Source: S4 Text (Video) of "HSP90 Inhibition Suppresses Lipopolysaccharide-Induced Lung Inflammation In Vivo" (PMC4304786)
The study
The authors give mice ganetespib before bacterial lipopolysaccharide and measure cells and inflammatory mediators in the lung. Separately, they film isolated mouse neutrophils in culture to test whether the drug acts directly on their survival.

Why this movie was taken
It is the vehicle (DMSO) control, without ganetespib, for the cultures given GM-CSF (10 ng/mL) as survival factor; companion movies show other treatments. Neutrophils were purified from mouse femur and tibia bone marrow (routinely >98% pure), labelled with Cell Tracker Green (green) and plated in 384-well plates. Propidium iodide in the medium (red) stains cells that have lost membrane integrity, that is, dead or dying cells. The colours appear overlaid on a grey transmitted-light image. Single panel, wide-field, 10x objective, 37°C, 10% CO2. One frame per hour; printed clock runs from 1 to 25 hrs. Scale bar 100 µm.

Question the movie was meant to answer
How do neutrophil viability and appearance behave over about a day in GM-CSF with vehicle only?

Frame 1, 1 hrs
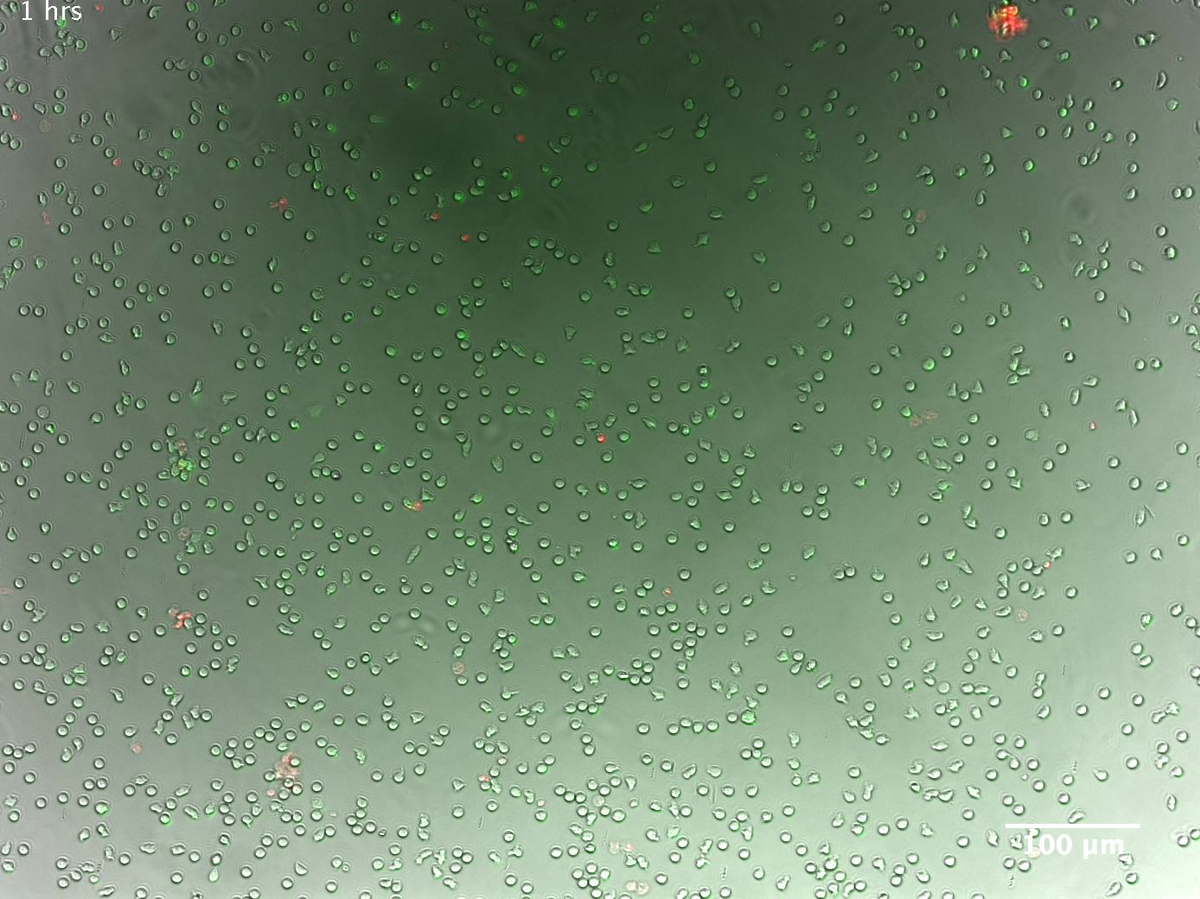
These are mouse bone-marrow neutrophils, terminally differentiated cells that do not divide and carry a built-in death programme. In other work, neutrophils without survival signals enter apoptosis within about a day as short-lived proteins such as Mcl-1 run down. GM-CSF delays this through its receptor, JAK2-STAT5 and PI3K-Akt signalling. Several kinases in such pathways depend on HSP90, so an inhibitor could plausibly weaken that support; this DMSO culture shows what GM-CSF does with HSP90 left alone. Cell Tracker Green is held in the cytoplasm, while propidium iodide binds nucleic acids only after the plasma membrane fails, so it reports late death and misses early apoptosis.

At 1 h the population is overwhelmingly membrane-intact: hundreds of dispersed neutrophils exclude propidium iodide, and only scattered single cells and a few clumps take it up. Those dead cells were probably damaged during isolation, since an hour is short for spontaneous apoptosis. Many neutrophils are still round, but many others are already elongated, wedge-shaped or angular, which suggests actin-driven polarisation and attachment to the plate. GM-CSF priming, contact with the plastic or handling could each cause this, and one frame cannot show whether the cells are crawling. Uneven background makes Cell Tracker brightness a poor measure of viability here.

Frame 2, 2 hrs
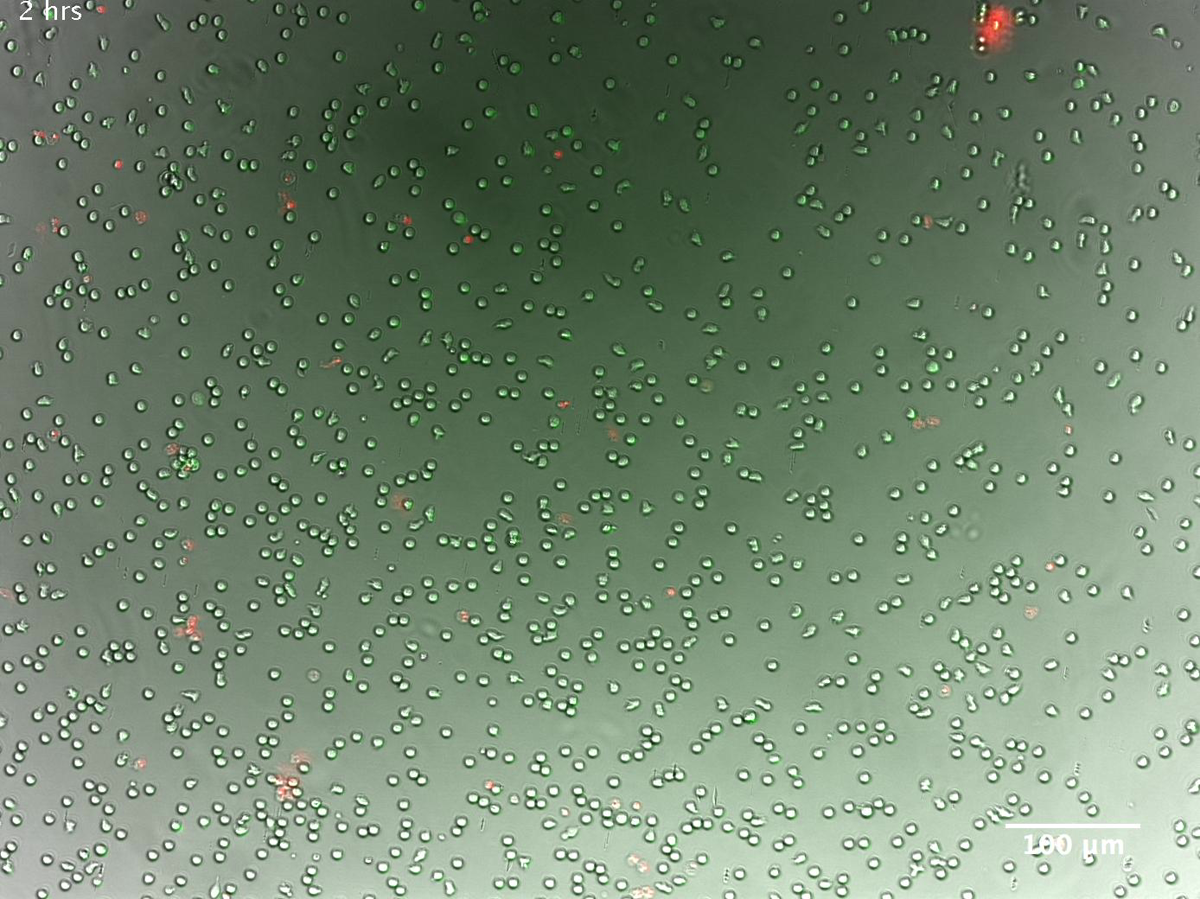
The neutrophils are alive and probably moving. Over this hour the intact cells have rearranged so much that most cannot be matched to their earlier positions, while several propidium iodide-positive cells and the paired ghosts beside them lie close to where they were. Bulk flow should have carried loosely held dead cells too, so actin-driven crawling is the likelier cause, although hourly frames show no paths and gentle drift of weakly attached cells remains possible.

More cells now look round, with fewer wedge-shaped or elongated ones among them, and some sit in small groups. This argues against a steady progression towards spreading; neutrophils probably alternate between polarised and rounded states, or early activation from handling is subsiding. A slight focus change makes cell centres brighter and may exaggerate the rounding.

Death is already rising from its low start: propidium iodide-positive spots roughly double, from about 15 to 35. Cells injured during isolation or plating are probably losing their membranes now, though the dye may also still be filling cells that were dead at 1 h. Nearly all the other neutrophils exclude it, but early apoptosis would not show yet.

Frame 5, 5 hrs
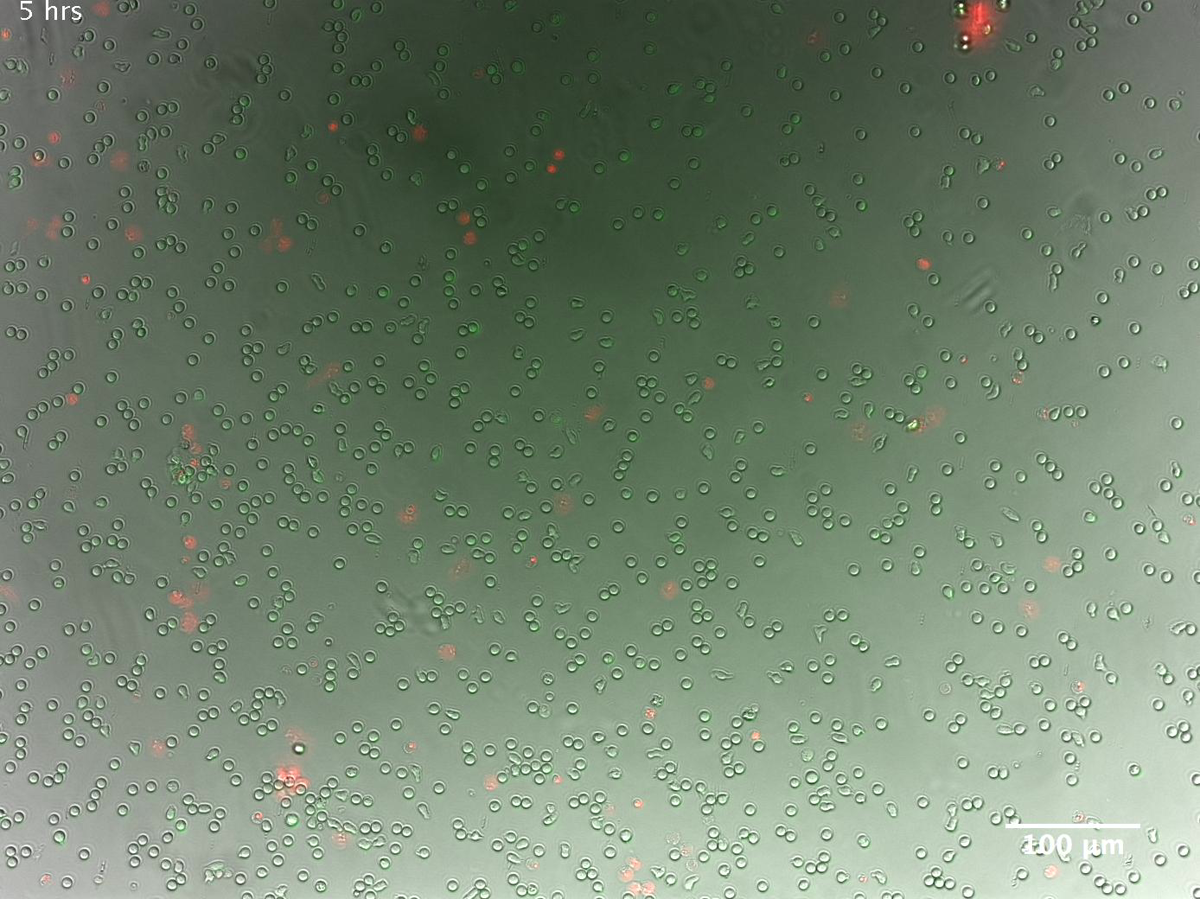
The neutrophils pass through an early bout of death while most of the population stays intact and motile. Propidium iodide-positive spots rise from about 35 at 2 h to just over 50 at 5 h, and the cells that exclude the dye fall from roughly 850 to 800. A rise this early probably reflects cells damaged by isolation and plating, more than the slow apoptosis that GM-CSF restrains; without an untreated culture, this movie cannot show how much survival the cytokine adds.

Some dead cells that stayed in place change from compact propidium iodide signals to broad, faint patches, even as neighbouring intact cells stay sharply outlined. Their chromatin is probably loosening and spreading after membrane failure; NET-like release is possible, but no DNA strands are resolved. At least one dead cell loses its stain and persists as a pale ghost, so counting stained cells at one time can underestimate total death.

Intact cells keep rearranging every hour, yet most are round and only a minority elongated. The angular shapes common at 1 h have thus largely given way to resting-looking ones, as expected if activation from handling were subsiding, although individual cells probably still switch between states.

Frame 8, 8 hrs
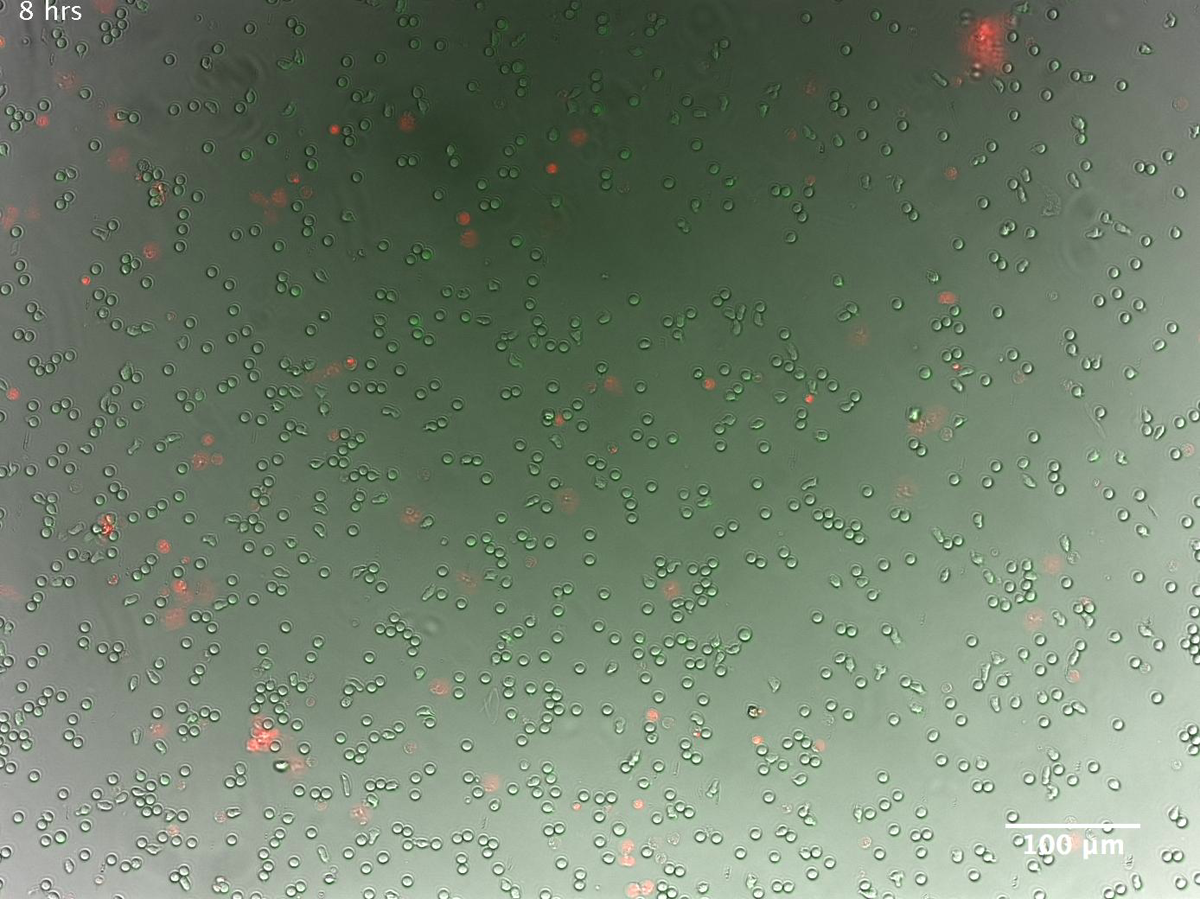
Neutrophils appear to be handling their dead neighbours as well as crawling past them. On the side of the well where cells lie near the dim edge, intact neutrophils have ringed propidium iodide-positive material since the first hour; the gathering is loose at 5 h, tight again at 6 h, and then mobile. It shifts almost 60 µm by 7 h, and what is probably the same cluster lies about 90 µm further away at 8 h, while single corpses close by hardly move. The larger dead clump below it also shifts, with intact cells massed beside it by 8 h. Such selective movement strengthens the case against bulk flow and suggests that live cells pull or push the corpses. Released DNA could make the corpses sticky, and damage signals or leukotriene B4 may recruit neighbours, as in neutrophil swarming; engulfment is not resolved.

Corpses age unevenly: in one dead pair, one cell stays compact while its partner becomes broad and faint.

The early bout of death is levelling off. Stained cells creep up to about 60 by 7 h and do not increase at 8 h, while most neutrophils still exclude propidium iodide and change shape, consistent with continuing GM-CSF support.

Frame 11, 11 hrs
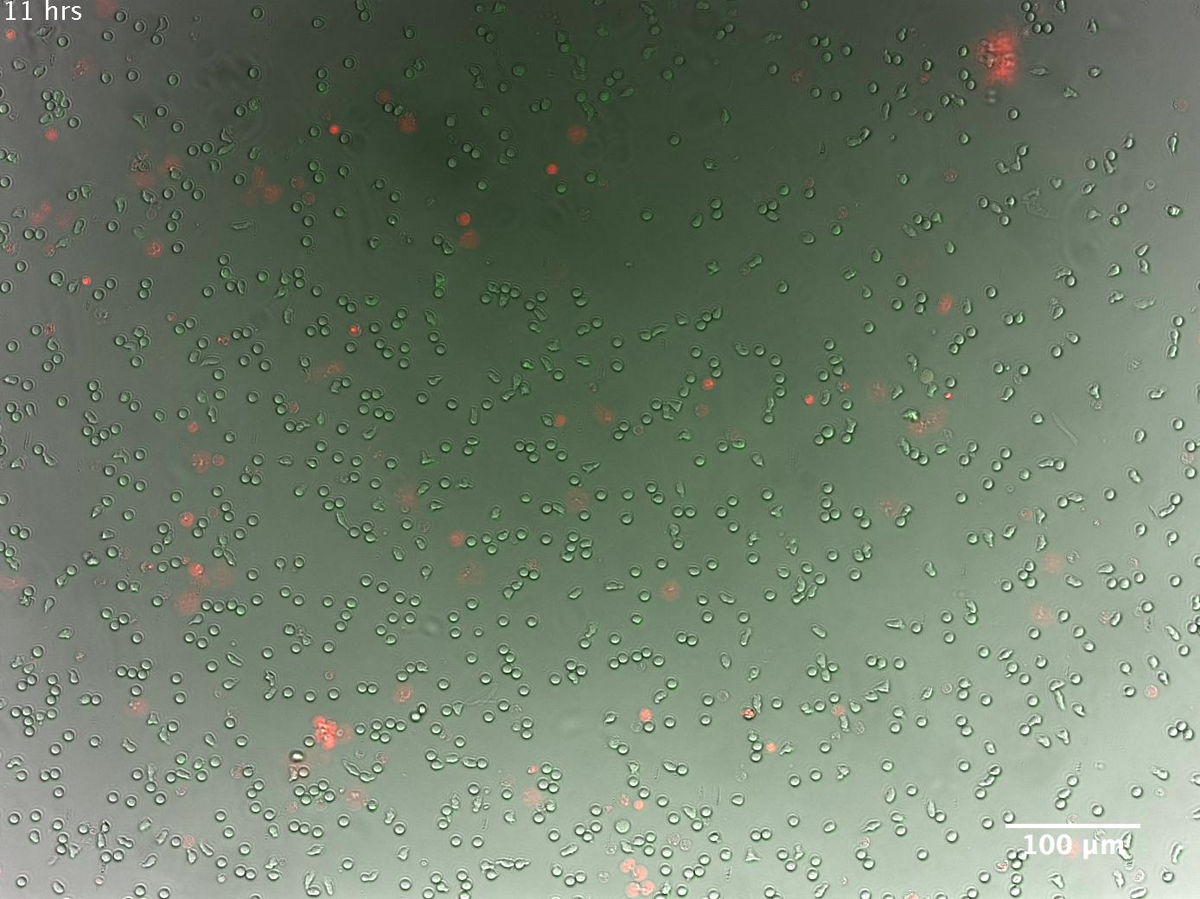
The neutrophils continue to shift dead material, but their gatherings around it are short-lived. Between 8 and 9 h the large propidium iodide-positive clump moves roughly 80 µm, with intact cells crowded against it. It then backtracks more slowly over the next two hours as the crowd thins. Most single corpses nearby stay put, so the reversal is hard to explain by steady drift; crawling cells probably tug the sticky clump until local attractants fade or they detach. The cluster near the dim edge is no longer recognisable from 9 h; it may have been dispersed, carried off or partly taken up.

One new death shows how quickly a corpse changes. A compact propidium iodide signal appears at 9 h, and what is probably the same cell is broader by 10 h, consistent with its nucleus swelling or its chromatin loosening after membrane failure.

New staining remains sporadic. Most neutrophils still exclude propidium iodide, and at 11 h more look elongated or angular than at 8 h, so they retain active shape change alongside intact membranes, as expected with GM-CSF support.

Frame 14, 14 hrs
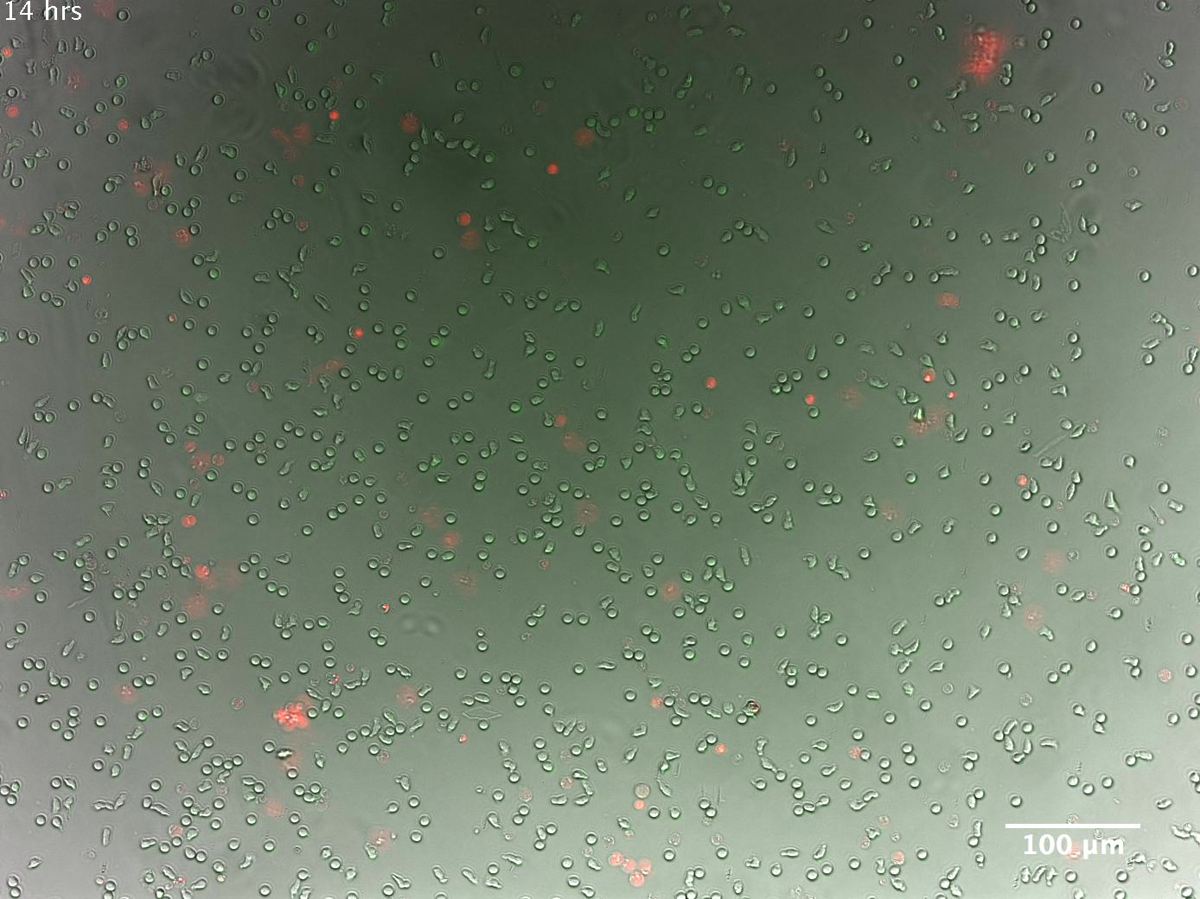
Most neutrophils remain membrane-intact and mobile. From 11 to 14 h they rearrange every hour, and elongated and angular cells become more common beside the persisting round ones, so GM-CSF cultures still support viability and probably actin-driven motility at this stage.

The live cells also keep disturbing the dead. The propidium iodide-positive clump continues its backtrack at about 10 µm per hour, slowing toward 14 h. Several single corpses, compact and diffuse, shift tens of micrometres in differing directions, while others hold position. This qualifies the earlier impression that mainly clumps move: adhesion and contact with crawling cells probably decide which corpses move, although local currents could contribute. At the dim edge of the field, stained material with intact cells around it appears at 13 h and is largely gone at 14 h, probably carried in and out.

Death remains sporadic. Two cells near the older corpses on the brighter side become stained at about 12 h and remain so at 14 h. One of them is swollen, pale and unstained at 11 h, then stains and holds a compact bright signal by 13 h, so it swelled before its membrane failed, more like lytic death than apoptotic shrinkage. Stained cells do not increase overall because other corpses broaden, fade or persist as pale granular ghosts, which now number clearly more than at 5 h and hide part of the cumulative death.

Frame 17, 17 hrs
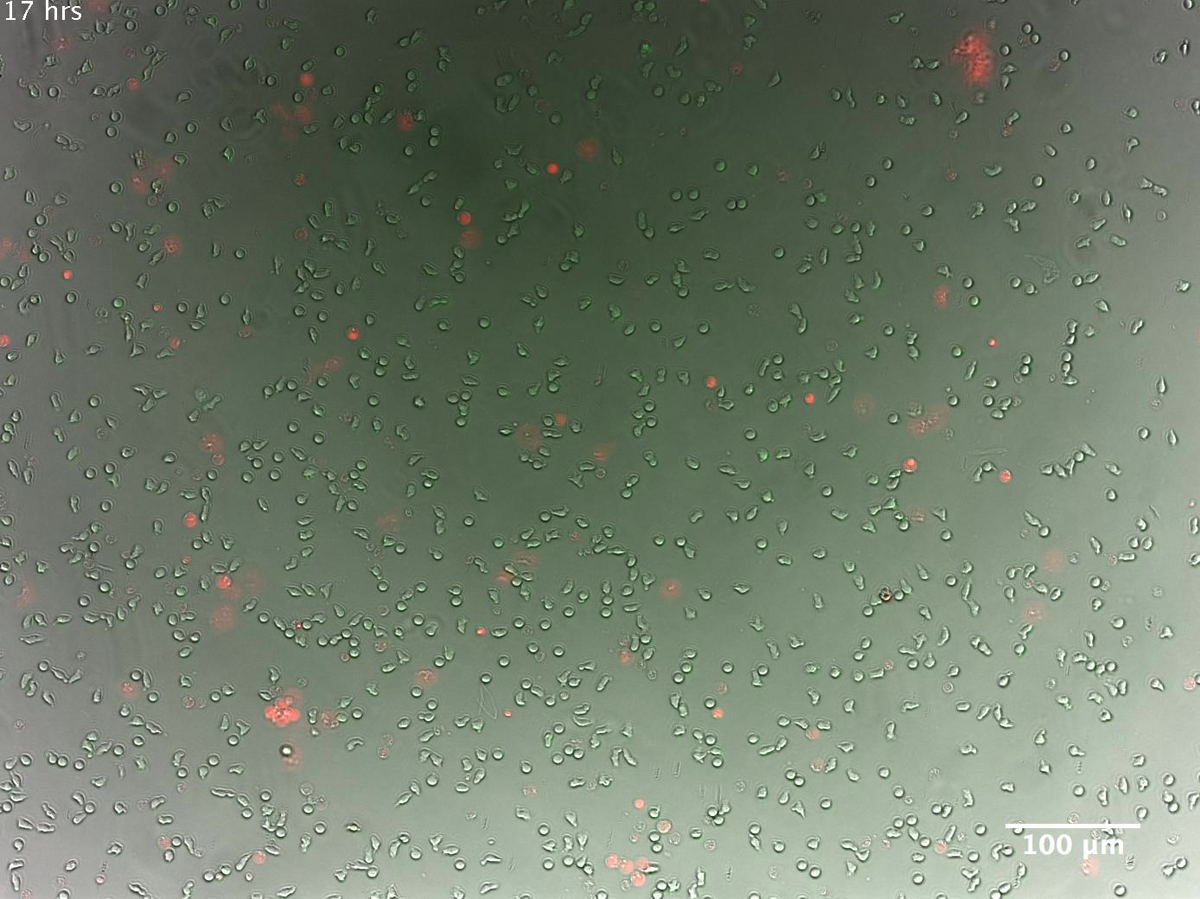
Most neutrophils are still membrane-intact at 17 h, and more of them are polarised. Elongated and angular cells make up a visibly larger share than at 14 h, when rounded ones were more prominent, and the intact cells again rearrange every hour. GM-CSF priming probably keeps their actin machinery active, but shape alone does not establish signalling.

Propidium iodide shows no wave of new death; several apparently new stained spots are more likely old corpses relocated. One compact corpse holds its place until 16 h, then is probably the one lying about 65 µm away at 17 h, while two neighbours stay fixed. A small dark-rimmed, stained body travels roughly 100 µm in the same last hour. Live neutrophils could be dragging or carrying this material, although uptake is unresolved.

The dead clump in the denser region shifts one way, then returns about 20 µm while an adjacent corpse stays put, again favouring local forces over bulk flow. The other large clump has almost stopped.

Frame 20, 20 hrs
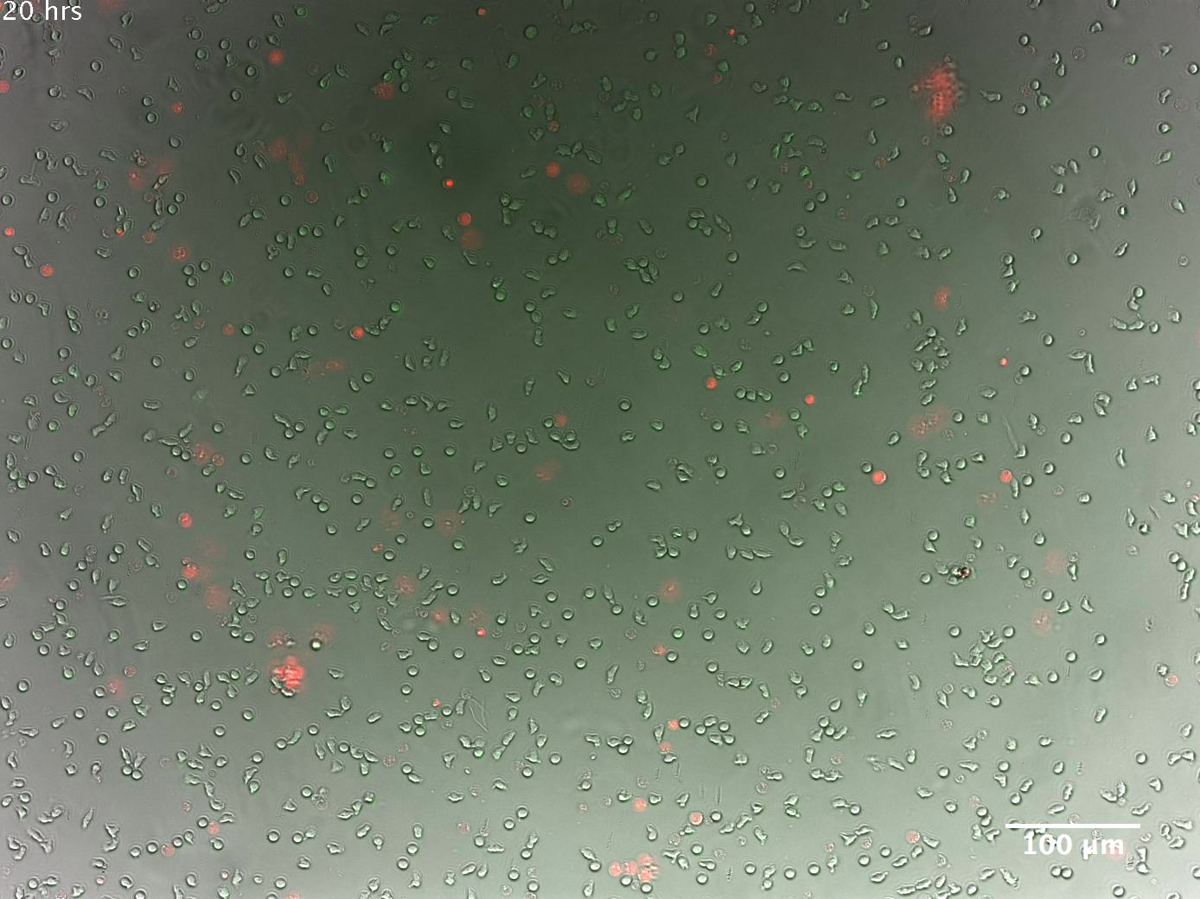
Most neutrophils remain membrane-intact and rearrange every hour, and the live cells are probably still shifting dead material. The large clump in the denser region travels roughly 95 µm between 17 and 18 h, then returns at 60-70 µm per hour. Paler stained debris and a refractile body accompany it but change sides around it, as expected if loosely tethered material were pulled and turned by sticky contacts. The other large clump, which had almost stopped, moves again by about 35 µm.

Elsewhere, neutrophils briefly converge on a single small target. A dark-rimmed stained body moves about 100 µm and at 18 h sits in a knot of about five intact cells, near a compact corpse that has also moved. By 19 h only two cells flank it, and by 20 h it lies roughly 90 µm away while that corpse and three stained neighbours hold position. Local attractants could draw such a rosette, as in swarming, and crawling neutrophils could be carrying the body, though uptake is unresolved.

Propidium iodide shows at most a few new deaths and no wave, but pale granular ghosts with little stain are now several times as numerous as at 5 h, so losses continue out of its view. Round and elongated cells still coexist without a clear further rise in polarisation. Survival at 20 h fits continued GM-CSF support.

